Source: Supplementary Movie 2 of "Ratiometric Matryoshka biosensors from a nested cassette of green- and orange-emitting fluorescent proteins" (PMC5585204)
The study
The authors build biosensors in which one fluorescent protein is nested inside another, so a single molecule carries a green reporter and an orange reference. They test calcium and ammonium transport versions in vitro and in living cells or plants.

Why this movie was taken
It is part of a test of the calcium sensor MatryoshCaMP6s in intact plants. An Arabidopsis seedling expressing the sensor (UBQ10 promoter) is filmed at a lateral root; salt (NaCl, about 50 mM final) is added to the liquid medium at 147 s. The sensor has a calcium-responsive green part (cpEGFP) and LSSmOrange, intended as the internal reference. This movie shows only the orange channel (570-650 nm), as average projections of confocal z-stacks, with 440 and 488 nm excitation. Colours are a 16-colour intensity scale (arbitrary units, about 0 to 1500), not different markers. Scale bar 50 µm. The supplement mentions an elapsed-time clock, but none is visible in the frames checked; the frame interval is not stated.

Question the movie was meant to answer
How does the orange signal in the root behave before and after salt is added?

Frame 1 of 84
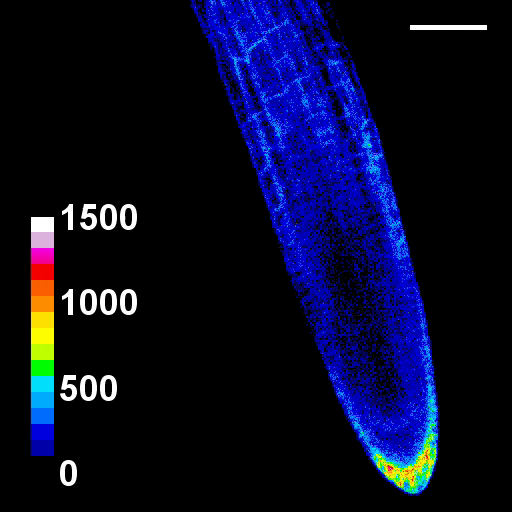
The living system is the tip of an Arabidopsis lateral root: a root cap sheathes the dividing meristem, and behind it cells enlarge their vacuoles and elongate. Each cell makes MatryoshCaMP6s. When cytosolic calcium rises, calmodulin in the sensor binds calcium and its partner peptide, and cpEGFP brightens. The nested LSSmOrange has no calcium switch of its own, so it should report mainly how much sensor is present.

In other work, salt raises root cytosolic calcium within seconds [PMC9960406], through combined ionic and osmotic stress. The test here is whether the reference holds steady through that response. Spillover of cpEGFP emission, or cell shrinkage that concentrates or shifts the cytosol, could make it move.

This first frame is the resting root before salt. Orange signal is strongest in the root cap, at roughly 600-1100 units, and mostly below 500 elsewhere. Older cells carry it in thin strips along their side and end walls around dark interiors, as expected for cytosol pressed outward by vacuoles. The meristem core is nearly dark, although its small cells are rich in cytoplasm; light loss in deep tissue, averaging through the stack or weaker expression could explain this. The matching green channel has a different pattern, brightest in the older cells, so orange brightness maps mainly sensor amount and optical access rather than calcium, with an unknown share of cpEGFP spillover.

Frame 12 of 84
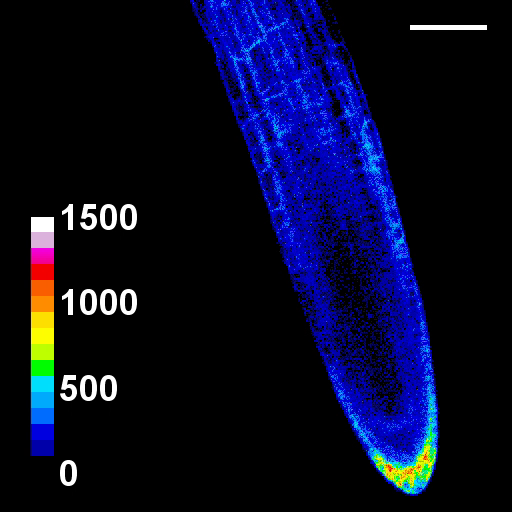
The root holds a steady state: its cells keep their sensor content, shape and position, and the orange signal shows no sustained change beyond flicker. The cap stays brightest, mostly about 600-1100 units, the flanks stay mostly below 500, and the meristem core remains dark, so that pattern is a stable feature of expression or optical access.

The outline and the cross-walls of the older cells also stay in place, with no sign of shrinkage that would concentrate the cytosol. Any growth is at most a fraction of a micrometre at the tip. Sensor synthesis and turnover are probably negligible over this interval, and bleaching is slight, because the cap's mean signal falls by only 1-2%.

This is the pre-salt baseline: the clock on the matching movies reads 47 s, and salt comes at 147 s. Steadiness at rest cannot exclude cpEGFP spillover, which only a calcium rise would expose.

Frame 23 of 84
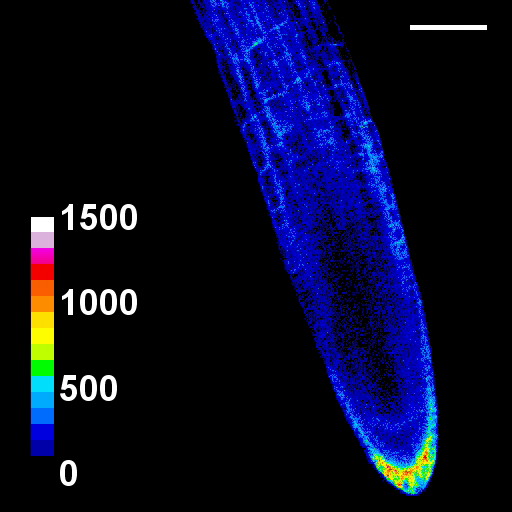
One root cap cell appears to fire a calcium transient on its own, well before salt, while the rest of the root keeps its sensor level steady. In the matching green channel the cell's signal roughly doubles, from about 450 to 950 units, peaks at about 80-90 s and is starting to fall by now (95 s).

In this same patch of about 100 square micrometres, the orange signal rises by roughly 60 units, or 9%, while similar patches elsewhere in the cap change by no more than about 20 up. Nothing moves or shrinks here, so concentration is an unlikely cause. The simplest reading is that cpEGFP light spills into the reference channel at roughly 0.1-0.15 of the green rise, although other calcium-dependent coupling between the two nested proteins could look alike.

Elsewhere the cap stays near 600-1100 units, the flanks mostly below 500 and the meristem core dark. A slightly brighter spot on one older cross-wall is within flicker. The stable background argues against strong bleaching, and the root shows no sign of water loss.

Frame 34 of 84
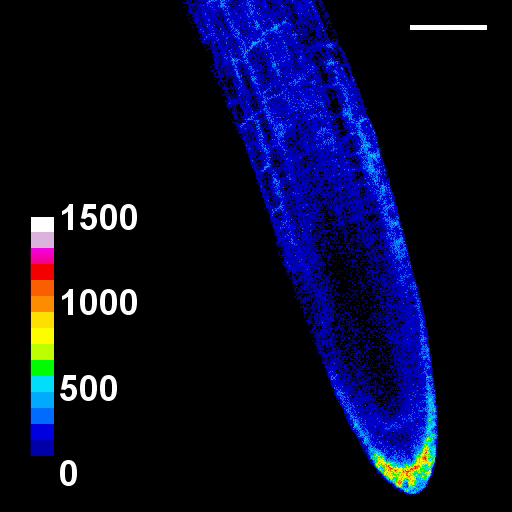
The root's older part is abruptly displaced while its sensor signal stays at baseline. For most of this interval the cells hold their places. Then, within the last stack, both flanks of the elongating region move the same way, their edges by up to 3-4 µm, and turn ragged, while the tip stays put to within about half a micrometre. Both sides moving together means a bend or a push, not swelling or shrinkage. Root growth or loss of turgor would probably build more gradually, and the ragged margin suggests the tissue moved while the stack was being collected.

The matching movies' clock reads 143 s here, one stack before the 147 s marked for salt. Liquid disturbance as the salt was pipetted is therefore a plausible cause, though nothing in the image shows the liquid itself.

LSSmOrange shows no rise or wave: the cap remains near 600-1100 units and the flanks mostly below 500. One flank and a cross-wall in the older cells look slightly fainter, probably through displacement rather than sensor loss. In the cap cell with the earlier spontaneous transient, green fades towards its starting level and orange settles with it.

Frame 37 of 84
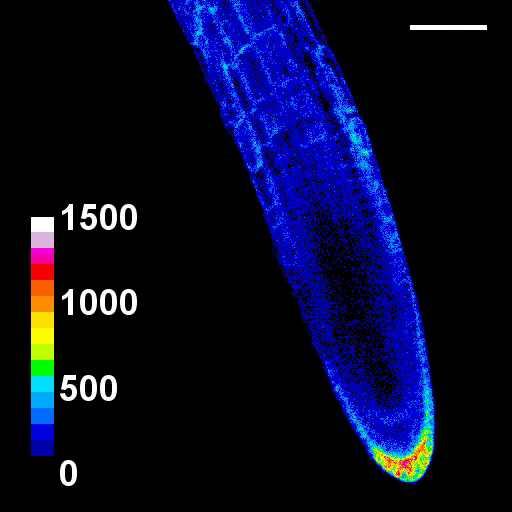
The salt response has begun: calcium rises first in the older outer cells and the root starts to shorten, probably by losing water. The clock on the matching movies puts salt at 147 s, two frames ago. By now (156 s) green signal has risen about 1.5-2-fold in both older flanks and is starting up in the cap, while the meristem core has not responded.

LSSmOrange rises in the same places. The older flanks brighten by about 12-18% over their resting level, with spots above 500, and the cap by about 8%, with areas near 1100-1200 units; the meristem core does not. New protein synthesis is too slow to explain this. A rise that appears where cpEGFP brightens fits spillover, roughly a tenth of the green change; denser packing of cytosol in shrinking cells or a focal shift could add to it. The reference is no longer strictly steady.

Over three frames the tip retracts by about 7 µm, and the older region swings sideways by about 5-10 µm, most in the oldest tissue. Junctions between outer cells end up about 2% closer to the tip, so bending in the image plane alone does not explain the change. Turgor loss in vacuolated cells would fit; foreshortening by tilt could contribute.

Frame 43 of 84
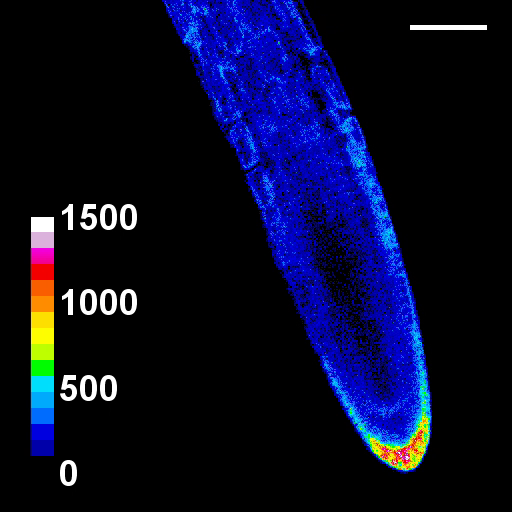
The calcium response now sweeps the whole root tip, and a faint copy of it runs through the reference. In the matching green channel the cap peaks at about 169 s, beyond the top of the display scale in places, and signal spreads up the outer layers and into the meristem by now (182 s). LSSmOrange follows in the same order: after the older flanks, the cap peaks near frame 40 about 18% above rest, with spots at 1300-1500 units, and the dark meristem core climbs by about a quarter. The older flanks are past their peak but still above rest. That order, and a size near a tenth of the green change, favour cpEGFP spillover over a focal shift or a simple concentration of cytosol.

Outer cells in the elongating region meanwhile appear to plasmolyse: dark gaps open between successive cells on both flanks, and one cell's sensor-filled margin forms a rounded outline separated from its neighbour. Such rounded ends are typical of convex plasmolysis [PMC4844282]. Fully mixed 50 mM NaCl would be a mild osmotic load, so the salt was perhaps locally stronger before mixing.

The tip retracts another 7-8 µm while these gaps move mostly sideways, which supports real shortening.

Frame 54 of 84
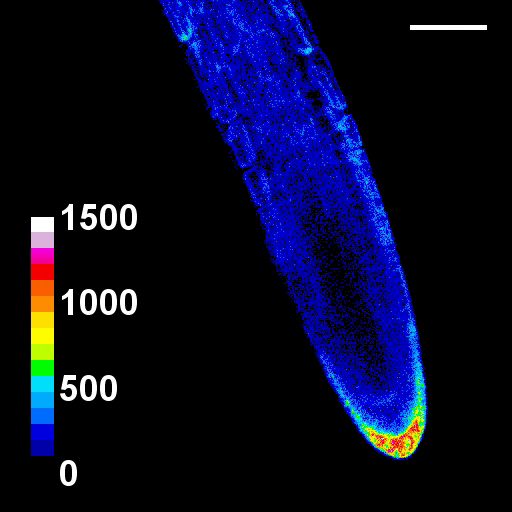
Calcium is falling in most of the root but not in the cap, and the reference falls unevenly with it. In the matching green channel the older flanks drop by about a third from frame 43 and the meristem fades after a peak near frames 44-46, while the cap stays bright at nearly three times its resting level. LSSmOrange in the meristem core returns almost to rest, and the flanks slip to about 5% below it. The cap eases from its peak, most of its 1300-1500 spots disappearing, but stays about 11% above rest. Continued shrinkage should concentrate the sensor everywhere, so this pattern weakens concentration as the main cause and fits spillover of cpEGFP light.

The root keeps losing length, probably because the salt is still drawing water from its cells. The tip retracts a further 8-9 µm, more slowly per frame than before, while the gaps between older cells hardly move lengthwise. The stretch from those gaps to the tip is therefore about 4% shorter.

In the oldest visible outer cells, sensor-filled cytosol gathers at the end facing the tip, clearly on one flank and more weakly on the other. The matching brightfield plane shows protoplasts with rounded ends in this region, which supports plasmolysis.

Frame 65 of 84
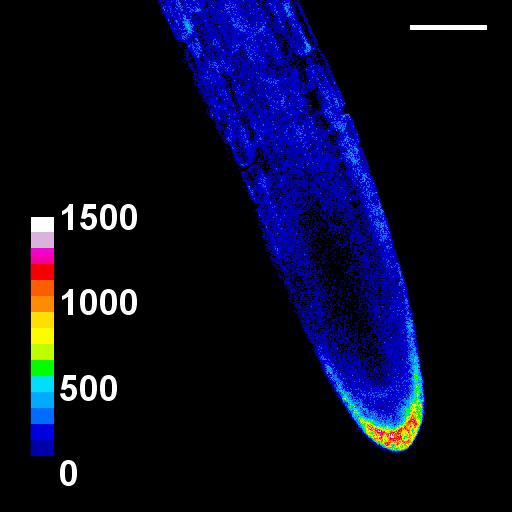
The root is still shortening, but more slowly, as expected if its cells are approaching a new water balance with the salt. The tip draws back about another 5 µm, while the gaps between older outer cells shift by only about 1 µm. The stretch from gaps to tip therefore loses roughly 2% of its length, with no clear narrowing; walls relaxing lengthwise as turgor falls would fit. The tip stays sharp in the matching brightfield plane, so tilt is unlikely to explain much of it.

In the oldest cells, the rounded sensor-filled end on one flank fades, and the brightest spot on the other now lies about 8 µm farther from the tip. Continued protoplast retraction, streaming or a focal shift could do this.

LSSmOrange in the cap stops falling and holds about 12% above rest, mostly around 700-1200 units. This is not a sign that calcium-linked spillover has ended: in the matching green channel the cap is still nearly three times its resting level. The older flanks do the opposite, their green signal sinking below its resting level and orange to about 11% below its own. Both shifts are in the direction spillover predicts, and the cap plateau argues against fast bleaching there.

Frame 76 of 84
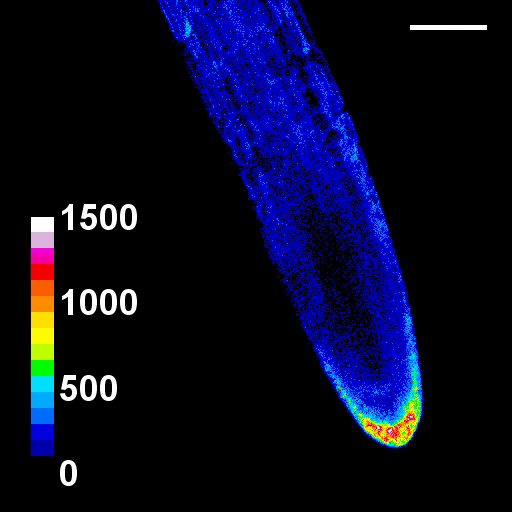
The root is probably nearing a new water balance with the salt. Its tip draws back about 3 µm, against about 5 µm in the previous interval of equal length, and the gaps between older outer cells stay within about 1 µm of their places. Those gaps persist and the root does not re-lengthen, so there is no visible recovery of turgor. Regaining turgor requires solute uptake or synthesis and probably takes longer than the three minutes since salt, so its absence here is not surprising.

LSSmOrange in the cap holds its plateau about 10% above rest, at roughly 700-1200 units. A few specks near 1500 are too small and scattered to count as a second rise. In the matching green channel the cap eases only slightly and stays more than twice as bright as before salt, so the plateau probably still contains cpEGFP spillover. That lasting green signal suggests calcium remains raised in the cap; a more alkaline cytosol, reported within 1-2 minutes of 50 mM NaCl in other roots [PMC9960406], could also help brighten cpEGFP. The older flanks stay below their resting level in both channels. Steady signal during further shortening suggests that concentration adds little, or that slow bleaching offsets it.

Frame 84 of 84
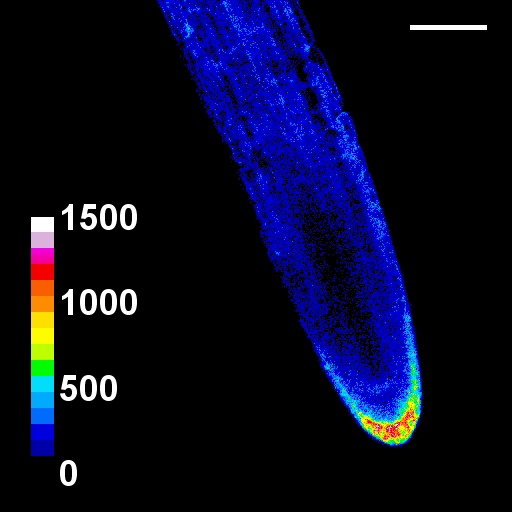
The root is still shortening, but only slowly, as expected if its cells are close to water balance with the salt. The tip draws back about 1.5 µm more in 35 s, while the older tissue shifts by no more than about 1 µm. The outer cells remain separated, and one keeps a rounded, sensor-lined end; the matching brightfield plane shows several protoplasts with rounded ends in this region. There is no sign that turgor is recovering.

LSSmOrange in the cap stays near 700-1200 units, with only flickering specks above that, and the flanks stay low.

Over the whole movie, the reference is steady at first, then brightens in the order of the calcium response: older flanks, cap, meristem core. It ends about 9% above rest in the cap, about 14% below in the older flanks and near rest in the meristem core. The matching green channel ends high in the cap, low in the flanks and near rest in the core. Subtracting spillover at the rate seen in the spontaneously active cap cell brings all these regions back to within about 5% of rest. The reference itself is therefore probably nearly stable, with no heavy sensor loss, but the recorded orange channel is not independent of calcium.

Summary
MatryoshCaMP6s fills the cytosol of a lateral root tip. Calcium-bound calmodulin brightens cpEGFP, while LSSmOrange is meant to report sensor amount. The matching movies carry a clock: frames are about 4.3 s apart and salt at 147 s falls on frame 35.

Before salt, the root held its shape and LSSmOrange was steady, about 600-1100 units in the cap and mostly below 500 elsewhere. The exception was one cap cell with a spontaneous green transient near 80-90 s, in which orange rose about 9%. At frame 34 the older tissue moved abruptly, probably as salt was pipetted.

After salt, the tip drew back by about 30 µm, quickly at first and slowly by frame 84. Measured from outer-cell junctions, the tip region shortened by 11-13%, probably because salt drew out water. Gaps opened between outer cells by frame 43. Orange rose in the older flanks (peak near frames 37-39), then the cap (frame 40) and the meristem core (frames 44-46), following the green response.

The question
Before salt, orange is stable except in the one active cap cell. Afterwards it rises briefly by about 12-18% in flanks and cap and by nearly 30% in the dim core. It ends about 9% above rest in the cap, about 14% below in the older flanks and at rest in the core. These changes follow green in place, order and sign at roughly a tenth of its size, so cpEGFP spillover is the likeliest main cause. Concentration and focus probably add little. The underlying reference seems stable to about 5%, judged from binned display values and one calibrating cell. Spillover makes the green-to-orange ratio understate the calcium rise.

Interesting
First, the spontaneous cap-cell transient tests the reference without salt or movement. I am fairly confident of the matching orange rise, less of its mechanism: optical spillover or coupling between the nested proteins. An LSSmOrange-only line and a cpEGFP-only sensor would separate them.

Second, the root shortens without clear narrowing, most strongly near the tip. Walls may recoil mainly lengthwise when turgor falls. The tip stays sharp in brightfield, so tilt is unlikely to account for it. Three-dimensional tracking of wall-stained roots, comparing NaCl with iso-osmotic mannitol, would test the cause.

Third, gaps and rounded protoplast ends, also visible in brightfield, suggest plasmolysis, perhaps from locally stronger salt before mixing. Confidence is moderate. Membrane and wall markers, with premixed salt delivered by perfusion, would settle it.

Fourth, the cap keeps a high green signal to the end, while older flanks fall below their start. Calcium may stay raised in cap cells, or cytosolic pH may shift. A pH sensor and a calcium-insensitive sensor would help.

